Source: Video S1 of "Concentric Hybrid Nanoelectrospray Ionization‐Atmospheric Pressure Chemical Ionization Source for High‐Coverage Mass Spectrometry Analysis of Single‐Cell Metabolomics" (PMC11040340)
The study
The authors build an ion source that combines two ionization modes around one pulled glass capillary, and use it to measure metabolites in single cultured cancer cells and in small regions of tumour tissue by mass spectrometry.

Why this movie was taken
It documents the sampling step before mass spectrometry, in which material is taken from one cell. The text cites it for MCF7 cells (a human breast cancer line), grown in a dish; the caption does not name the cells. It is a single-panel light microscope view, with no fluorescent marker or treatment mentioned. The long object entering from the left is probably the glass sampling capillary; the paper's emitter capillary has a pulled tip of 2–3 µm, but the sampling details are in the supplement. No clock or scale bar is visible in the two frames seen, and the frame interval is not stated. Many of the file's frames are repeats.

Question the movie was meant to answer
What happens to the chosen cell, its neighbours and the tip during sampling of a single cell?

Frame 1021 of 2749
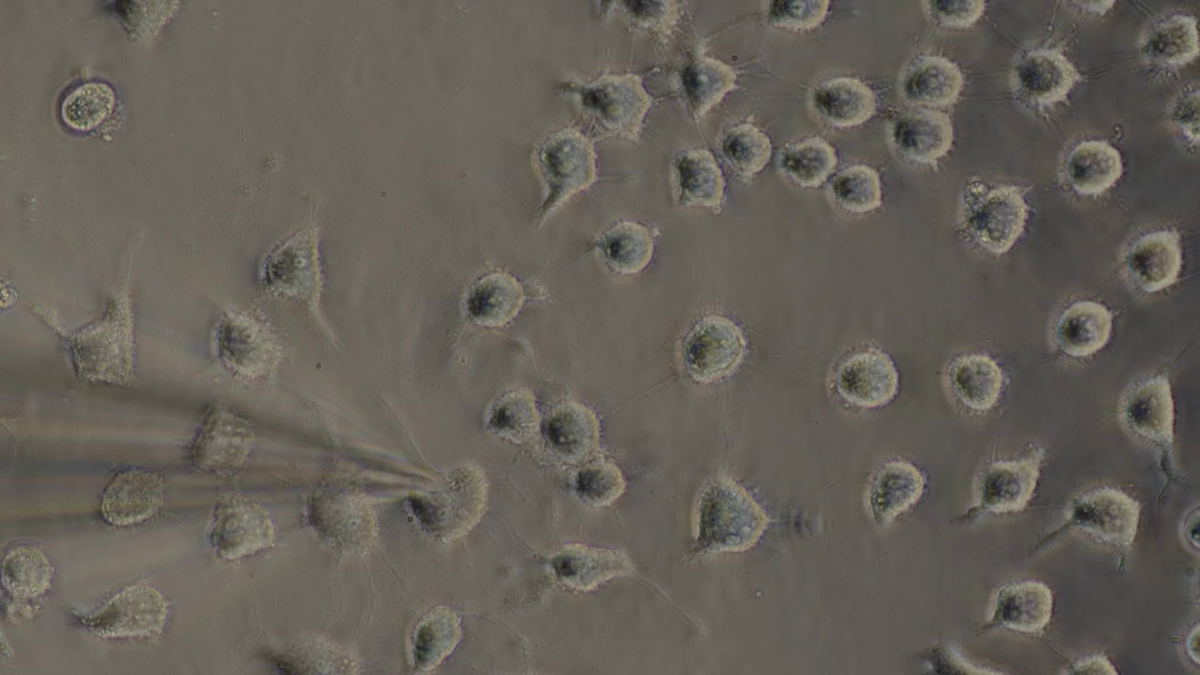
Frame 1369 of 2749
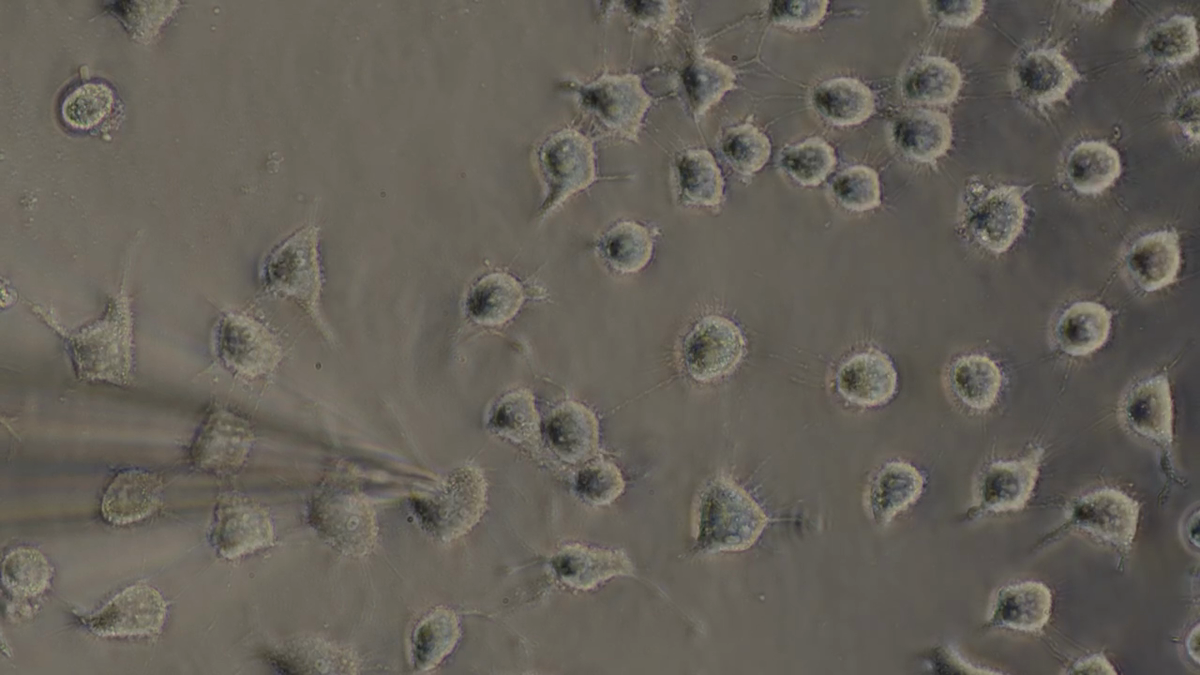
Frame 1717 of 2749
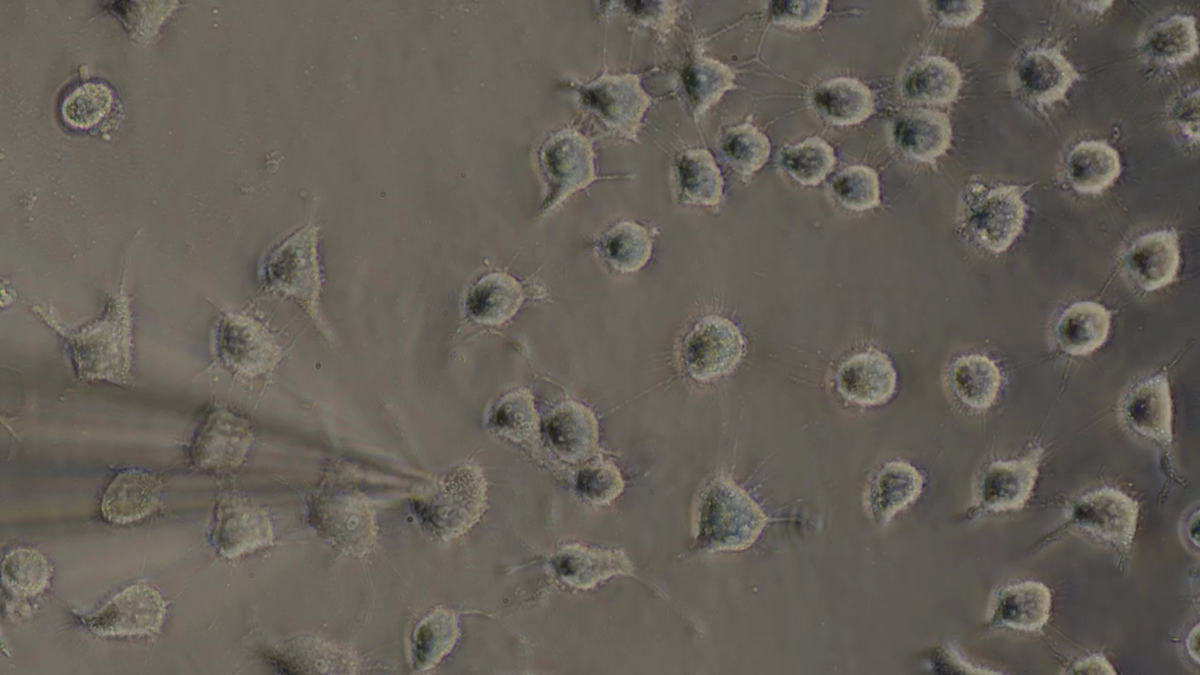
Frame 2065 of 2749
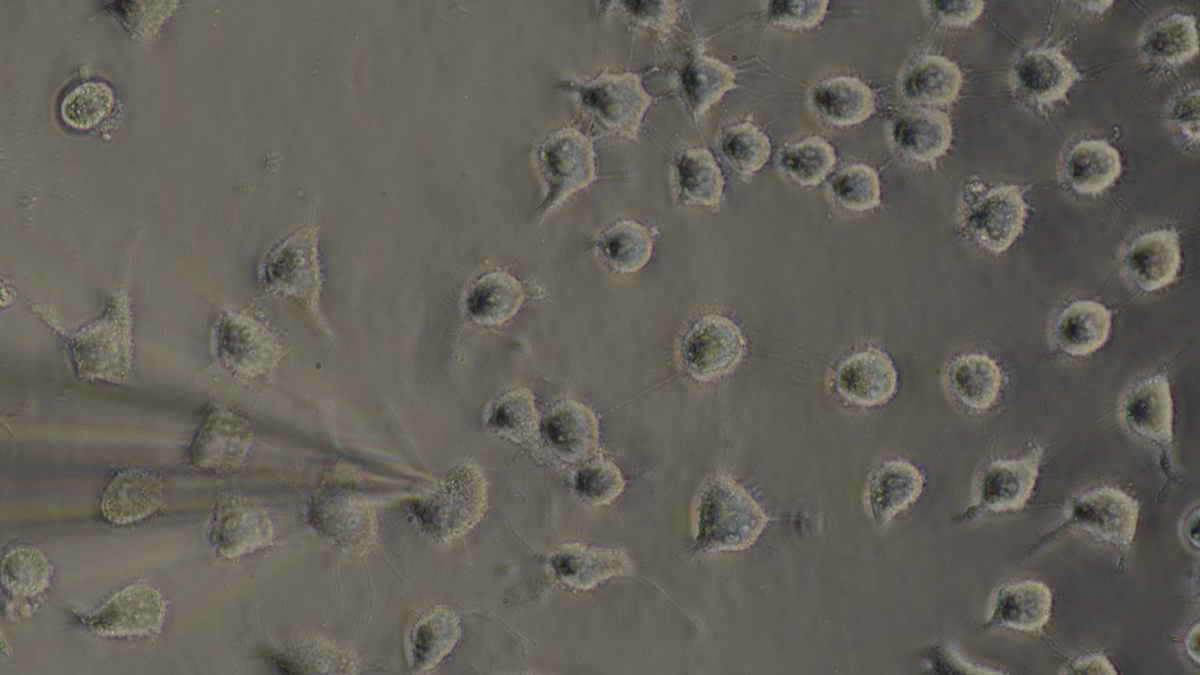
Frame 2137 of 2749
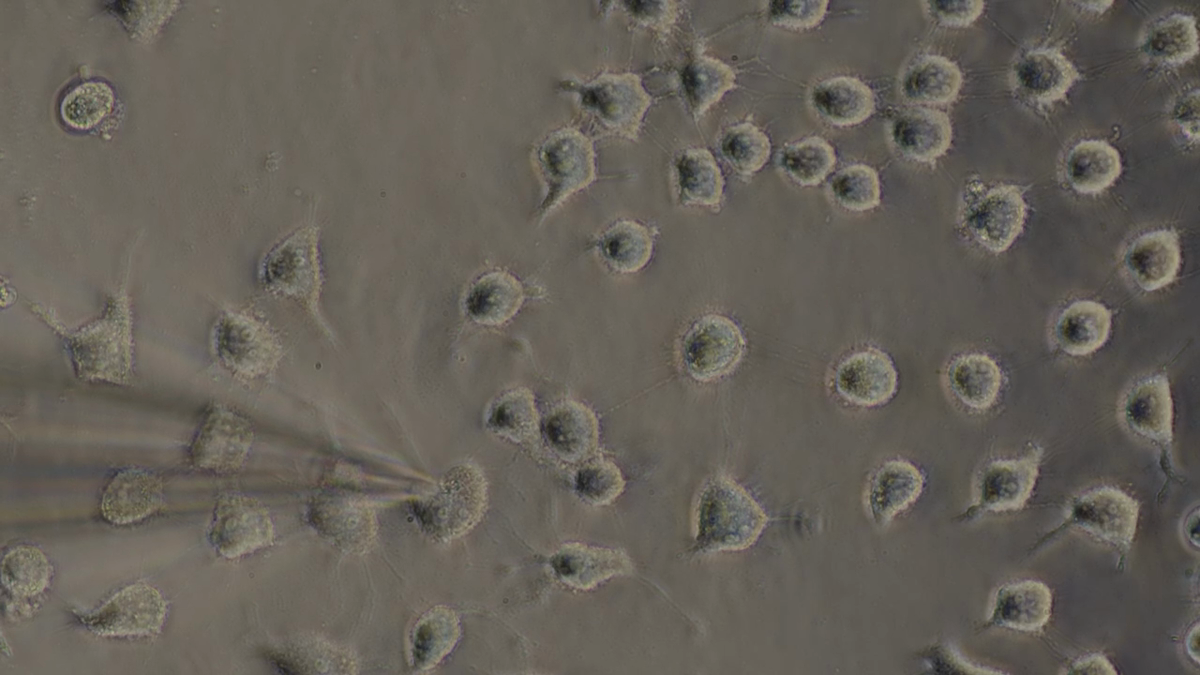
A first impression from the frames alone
The target cell alone becomes lastingly coarser, well after contact and early filling. Seen: granules and short streaks spread over the tip-facing half from about frame 1000 to 1700 and stay. The notes measure about a 17% rise in fine texture between stretches of similar focus, against 4% or less in nearly all other cells. The delay after first contact and the first fluid entry suggests a slow cell response. Inferred causes are cortex wrinkling over a slackened membrane, organelles gathering at a wound, or dilution and vacuolation after a small leak. Membrane repair is known to recruit vesicles and actin to a wound. If the cell was remodelling before or during collection, the measured metabolites may include a wound response.

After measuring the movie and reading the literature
Sampled cell looks rougher beside the glass needle
In one movie, the single cell being sampled by a glass needle gains fine surface texture that 41 other cells in view do not, but focus drift hides when this starts and the needle itself, rather than a cell response, may cause it.

First, what could not be tested. The onset falls on a focal shift between about frames 900 and 1350, and no late frame returns to the early focal plane (best correlation 0.960). There is no touched-only or punctured-only cell, no volume measure, and only one sampled cell.

The change itself can be seen. The cell is smooth before about frame 850 and carries granules and streaks by frame 1700 that remain to the end. Without focus matching its fine texture rises 51%; the other 41 cell discs range from -15% to +18%. Part of this must be focus, since untouched cells change in parallel.

Focus swings back near frames 1937-2112 and matches frames 1262 and 1312. Across this one usable comparison the target gains 11% and its lower body 22%, and 0 of 41 controls reach the target (mean -0.5%, SD 2.3, maximum +4.0%). Three focus references close to the target give +10.7 to +13.6%, again 0 of 41. So a late, target-specific gain in fine texture is supported in this movie, and it holds from about frame 1650 onward (-1.5% afterwards).

Several measurements limit the claim. In a coarser band the target gains only 2.3% and 2 of 41 controls exceed it. The side away from the tip gains 2.8%, within controls. The target already wandered 3.9% between two early windows (all). 'Coarser' is therefore a visual impression; the measured gain is fine texture, mainly in the lower body and beside the capillary.

The cause is untested. The supplement describes insertion followed by 90 s of suction, and the file would last about 92 s at 30 frames per second, so loss of contents during sampling is the simplest account. But shrinkage is not shown. The capillary drifts 9-10 px, changes abruptly several times, and lies next to the strongest gain, so pushing or optical overlay is nearly as likely. A wound response has no specific support.

The source paper reports partial cytoplasm sampling; in the passages and figures opened it does not report this change. Suction-induced beading of mitochondria and volume loss on extraction are known. What remains is a single, ambiguous example of an expected disturbance.

Next test: locked focus, with touched-only, punctured-only and aspirated cells and a height measurement.

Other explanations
1) Capillary pushing, dragging or optical overlay. FOR: 9-10 px shank drift; abrupt capillary-region changes near 916, 1356, 2141; breaks in the target's similarity near 1350 and 2150; matched gain strongest near the capillary and absent in the far-side disc. AGAINST: the lower body is visible outside the glass outline. About 35%.
2) Focus alone. FOR: onset coincides with the focal shift, and many cells follow focus. AGAINST: 0 of 41 controls match the target with four focus references, three of them near the target. Survives only if the target itself tilted or rose. About 12% as whole cause; it probably supplies a substantial part of the 51%.
3) Active wound response. FOR: wound-site actin and membrane accumulation is described in abstracts. AGAINST: no reporter; the delay falls on the focus shift. About 8%.
4) Swelling or vacuolation from PBS. FOR: cells are in PBS. AGAINST: no clear vacuoles or bulge; similar rings appear with focus in an untouched neighbour. About 5%.

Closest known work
Nearest opened: PMC8942278 (mitochondria transplantation; passages). Same: suction changes the target cell's inner structure; mitochondrial tubules bead under flow, calcium independent, not on insertion alone. Different: FluidFM, labelled organelles, milliseconds to seconds.
PMC9402441 (Live-seq; opened in passages). Same: extraction visibly changes the sampled cell; volume falls 40-70% in RAW cells and recovers in 100-320 min. Different: volume, not texture; FluidFM.
PMC6134770 (protein fishing; opened in passages): warns that large extractions could alter native proteomic signatures; no morphology course in the passages read.
PMC11886952 (capillary lipidomics; opened): no passage on cell morphology found.
PMC6636100, PMC8509258: not opened, abstracts only.
Left as new: only a texture time course of one cell under slow capillary suction, of undecided cause.

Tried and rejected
Fixed-box texture without drift correction: nothing clear. My earlier reading that the change spreads over the whole cell: withdrawn, the far-side disc is within controls; distance bands from the tip (+10.5, +6.6, +22.5, +12.3%) had no control and mix the lower body into the outer bands. 'Coarser' as a scale: weakened, the 2-4 px band barely changes. Dip at 2141 as biology: rejected. Cell shrinkage from the dark patch or the edge: not shown. Nucleolus-like rings as a target response: rejected, they appear with focus in a neighbour. Delayed onset as biological delay: unproven.

